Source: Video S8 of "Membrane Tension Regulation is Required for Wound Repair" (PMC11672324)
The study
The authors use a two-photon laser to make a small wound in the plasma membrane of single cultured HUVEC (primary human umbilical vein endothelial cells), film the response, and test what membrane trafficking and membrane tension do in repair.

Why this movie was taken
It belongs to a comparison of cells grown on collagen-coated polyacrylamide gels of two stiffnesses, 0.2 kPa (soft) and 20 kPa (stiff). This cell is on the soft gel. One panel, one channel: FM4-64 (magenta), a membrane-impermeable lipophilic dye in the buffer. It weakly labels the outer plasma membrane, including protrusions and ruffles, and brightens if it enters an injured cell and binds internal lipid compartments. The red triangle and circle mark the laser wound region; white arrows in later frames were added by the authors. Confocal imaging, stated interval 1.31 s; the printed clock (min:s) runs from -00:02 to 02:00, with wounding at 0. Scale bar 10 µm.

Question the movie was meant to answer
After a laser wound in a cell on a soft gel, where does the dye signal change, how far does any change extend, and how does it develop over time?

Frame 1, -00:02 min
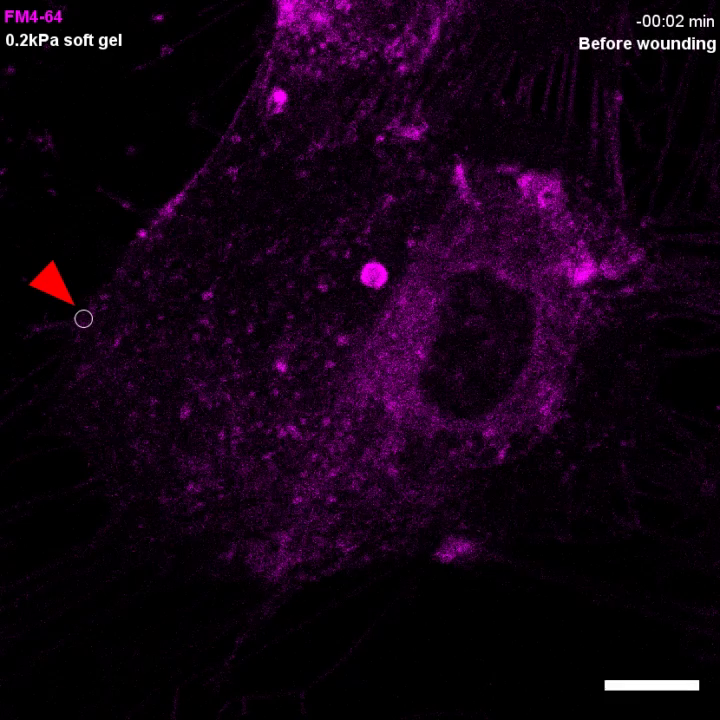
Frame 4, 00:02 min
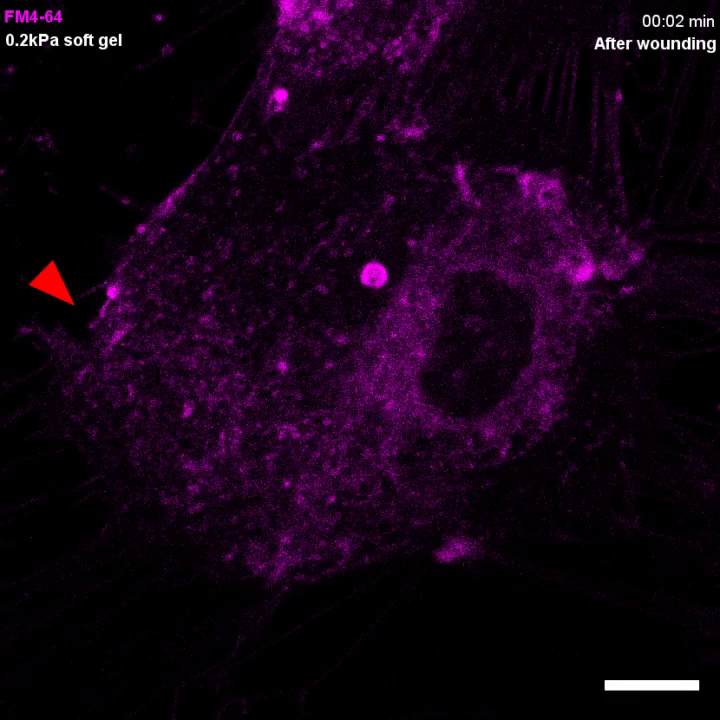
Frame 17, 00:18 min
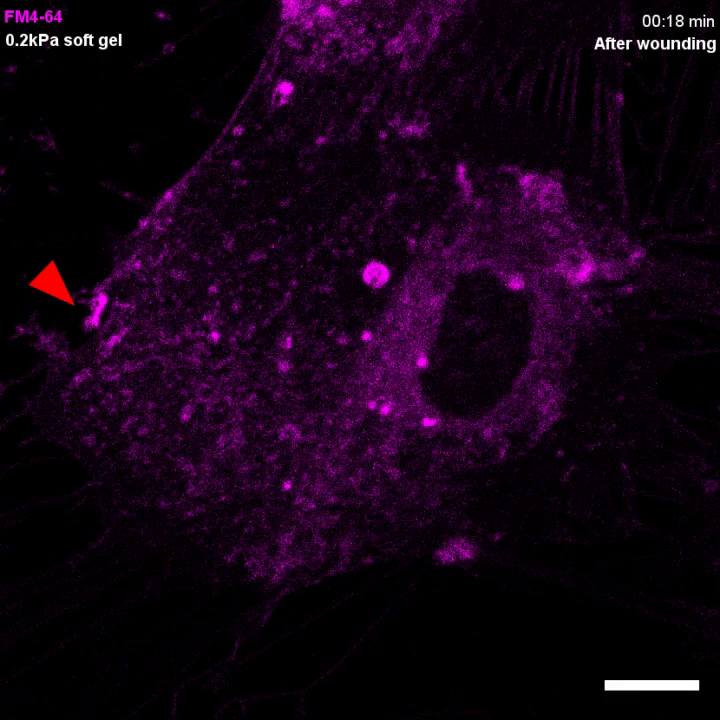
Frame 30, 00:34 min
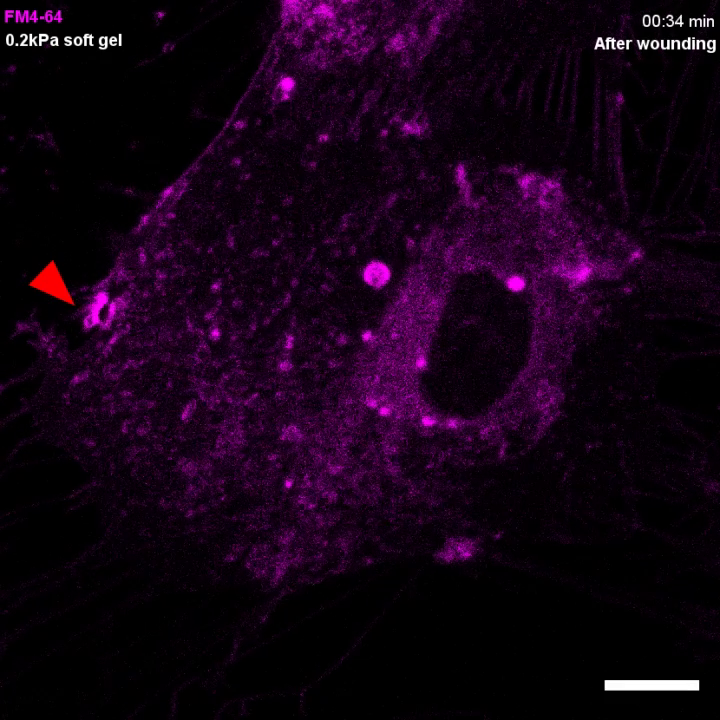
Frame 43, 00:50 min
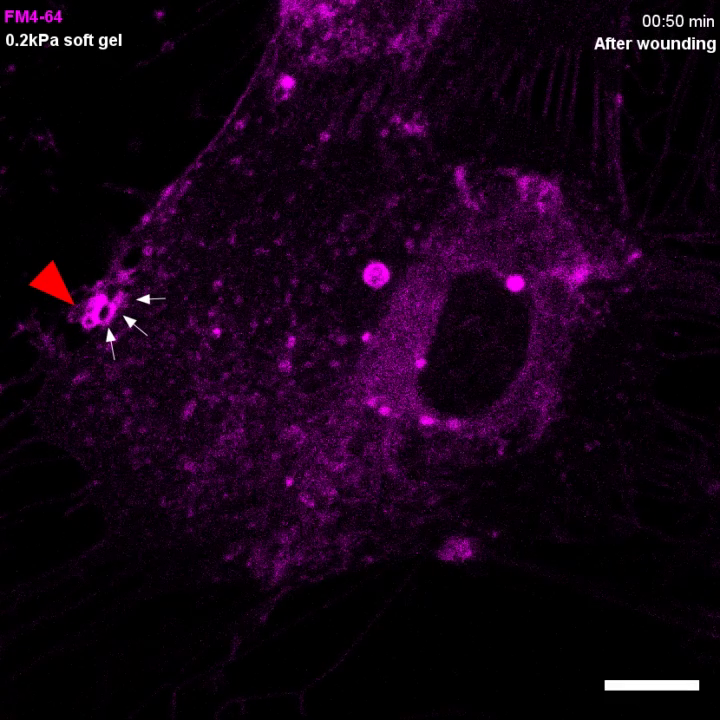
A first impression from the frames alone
Bright puncta switch on beside the nucleus beyond the apparent dye front. Seen: several compact puncta appear along the near side and lower border of the nucleus within about 4-12 s and persist, while the surrounding haze hardly changes and the graded lamellar rise ends near 25 µm. Known: FM4-64 brightens in lipid. Inference: either dye below detection reaches compartments with very high affinity (for example lipid droplets or multilamellar bodies), or calcium makes pre-loaded endosomes move, cluster or fuse. The second option would be a remote organelle response to a local wound.

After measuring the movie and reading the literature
Distant spots switch on seconds after cell wounding
In one laser-wounded blood-vessel cell, eight small bodies 28-46 µm from the wound lit up in place at separate moments within 26 seconds, well ahead of the visible dye; whether they opened to the dye outside or captured dye leaking in from the wound has not been tested.

The cause is untested: there is no calcium-free movie, mock wound, organelle marker or z-stack. What follows separates what is seen from what is inferred.

Seen. A laser wound at the edge of this soft-gel endothelial cell gives a graded haze that fades near 25 µm. Beyond it, eight small bodies switch on 28-46 µm from the wound: six within 10 s, the others at 17 and 26 s. None follows, and running the movie backwards gives no equivalent event. Each is 0.75-1.5 µm wide and brightens in place. Six of eight are abrupt, with 43-78% of the rise in one 1.3 s frame; the last two are slower. Local surroundings stay nearly flat for five and rise somewhat for three. Most lie at the near and lower nuclear border, one on the far rim.

The stiff-gel cells do the same: 17 early far events in the resealing cell, 26 in the non-resealing one, where 8 more follow. The S9A distances are overestimated by up to 5 µm and may include a second cell. Ordinary-dish movies show only a few weak puncta; in S2 the detector found none early and far.

Inferred. Abrupt, stationary, asynchronous brightening is expected when compartments open one by one to dye already in the bath. Onset is not significantly ordered by distance in three movies. The same laboratory showed with pH reporters that wounding triggers lysosome exocytosis near and far from the wound, and recorded a calcium wave (PMC10161044). In lung cells FM dye brightening is used to report fusion pores (PMC2882333). I put remote exocytosis at about 50%.

The main rival, at 33%, is dye leaking in through the wound and being captured by lipid-rich bodies. Several results favour it: the main-movie distance trend is positive (0.47, n=7), the latest bodies are slow and far, recruitment continues in the unsealed cell, and a 5 µm body there fills over 15 s from broadly the wound side. The paper also finds little receptor exocytosis on soft gels. Focus change is possible for the slow bodies, since the nucleus darkens and only two baseline frames exist. Movement or clustering is not supported.

The paper calls dye-rich structures on soft gels confined to the wound site and, in the passages read, does not discuss these puncta; it maps distant receptor exocytosis in dying stiff-gel cells. I class this as a new case of a known kind. The decisive test is FM4-64 with pHluorin-LAMP1, a Weibel-Palade marker and a lipid-droplet dye, in z-stacks, with and without calcium.

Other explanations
1. Dye entering by the wound, too dilute to see in cytosol, captured by lipid-rich bodies (lipid droplets, multilamellar bodies): about 33%. For: brightest and most numerous in the non-resealing cell, gradual filling from below in S9B, slow late bodies and positive distance trend in the main movie. Against: abrupt steps in 6 of 8, neighbours switching seconds apart, steps ahead of the haze. Untested: lipid-droplet marker; dye-free wounding.
2. Focus or shape change bringing bright bodies into plane: about 8%. For: slow nuclear darkening, two baseline frames, no z-stack. Against: independent step times; reversed steps 0 (main), 1 (S9A), 2 (S9B). Could explain the slower 17 and 26 s bodies.
3. Pre-loaded organelles moving, clustering or fusing with each other: about 6%. Against: rise in place, no bright incoming object seen, annulus not depleted. Not tested with a tracker.
4. Compression, display scaling or noise: about 3%. Against: large lasting rises with local surroundings mostly flat.

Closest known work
Nearest: PMC10161044 (opened in passages). HUVEC, two-photon wounds, FM4-64 in bath; pHluorin-LAMP1 late endosome/lysosome exocytosis near and farther from the wound, not needed for resealing; early-endosome exocytosis near the wound follows a calcium wave. Same cell, wound and possible process. Left as new: stepwise FM4-64 bodies near the nucleus, not described in the passages read.
PMC11672324 (source, opened): distant TfR-SEP exocytosis in dying stiff-gel cells; no analysis of FM4-64 puncta.
PMC2882333 (opened): FM1-43 rise reports lamellar body fusion pores; other cell, no wound.
PMC439782 and PMC3843139 (opened by keyword, no FM match): lysosome and Weibel-Palade body exocytosis, abstracts only otherwise.
PMC10667805 (not opened; abstract): calcium-triggered early-endosome exocytosis in repair.

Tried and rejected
A first peak-based onset test mixed haze and ruffles with compact bodies and gave rho -0.63 in S9A; replaced. Checks failed for the main movie and were redone. In checks the S9A wound was placed at y=645, about 4-5 µm further from the nucleus than the displayed circle (about y=607-613): S9A distances are overestimated by up to about 5 µm, some of its 17 'far' events nearest the 25 µm cut may lie inside it, and its distance correlation is approximate. S9A shows two nuclei, so its most distant events may lie in a second cell; cell borders were not segmented in any movie. Some S9A traces later fade, so persistence is not universal. Compound fusion of the 5.3 µm body was tested and not supported: it fills from lower left, not from the neighbouring punctum. Counts depend on threshold. Literature searches found no direct match for FM dye staining Weibel-Palade bodies or lipid droplets after wounding.

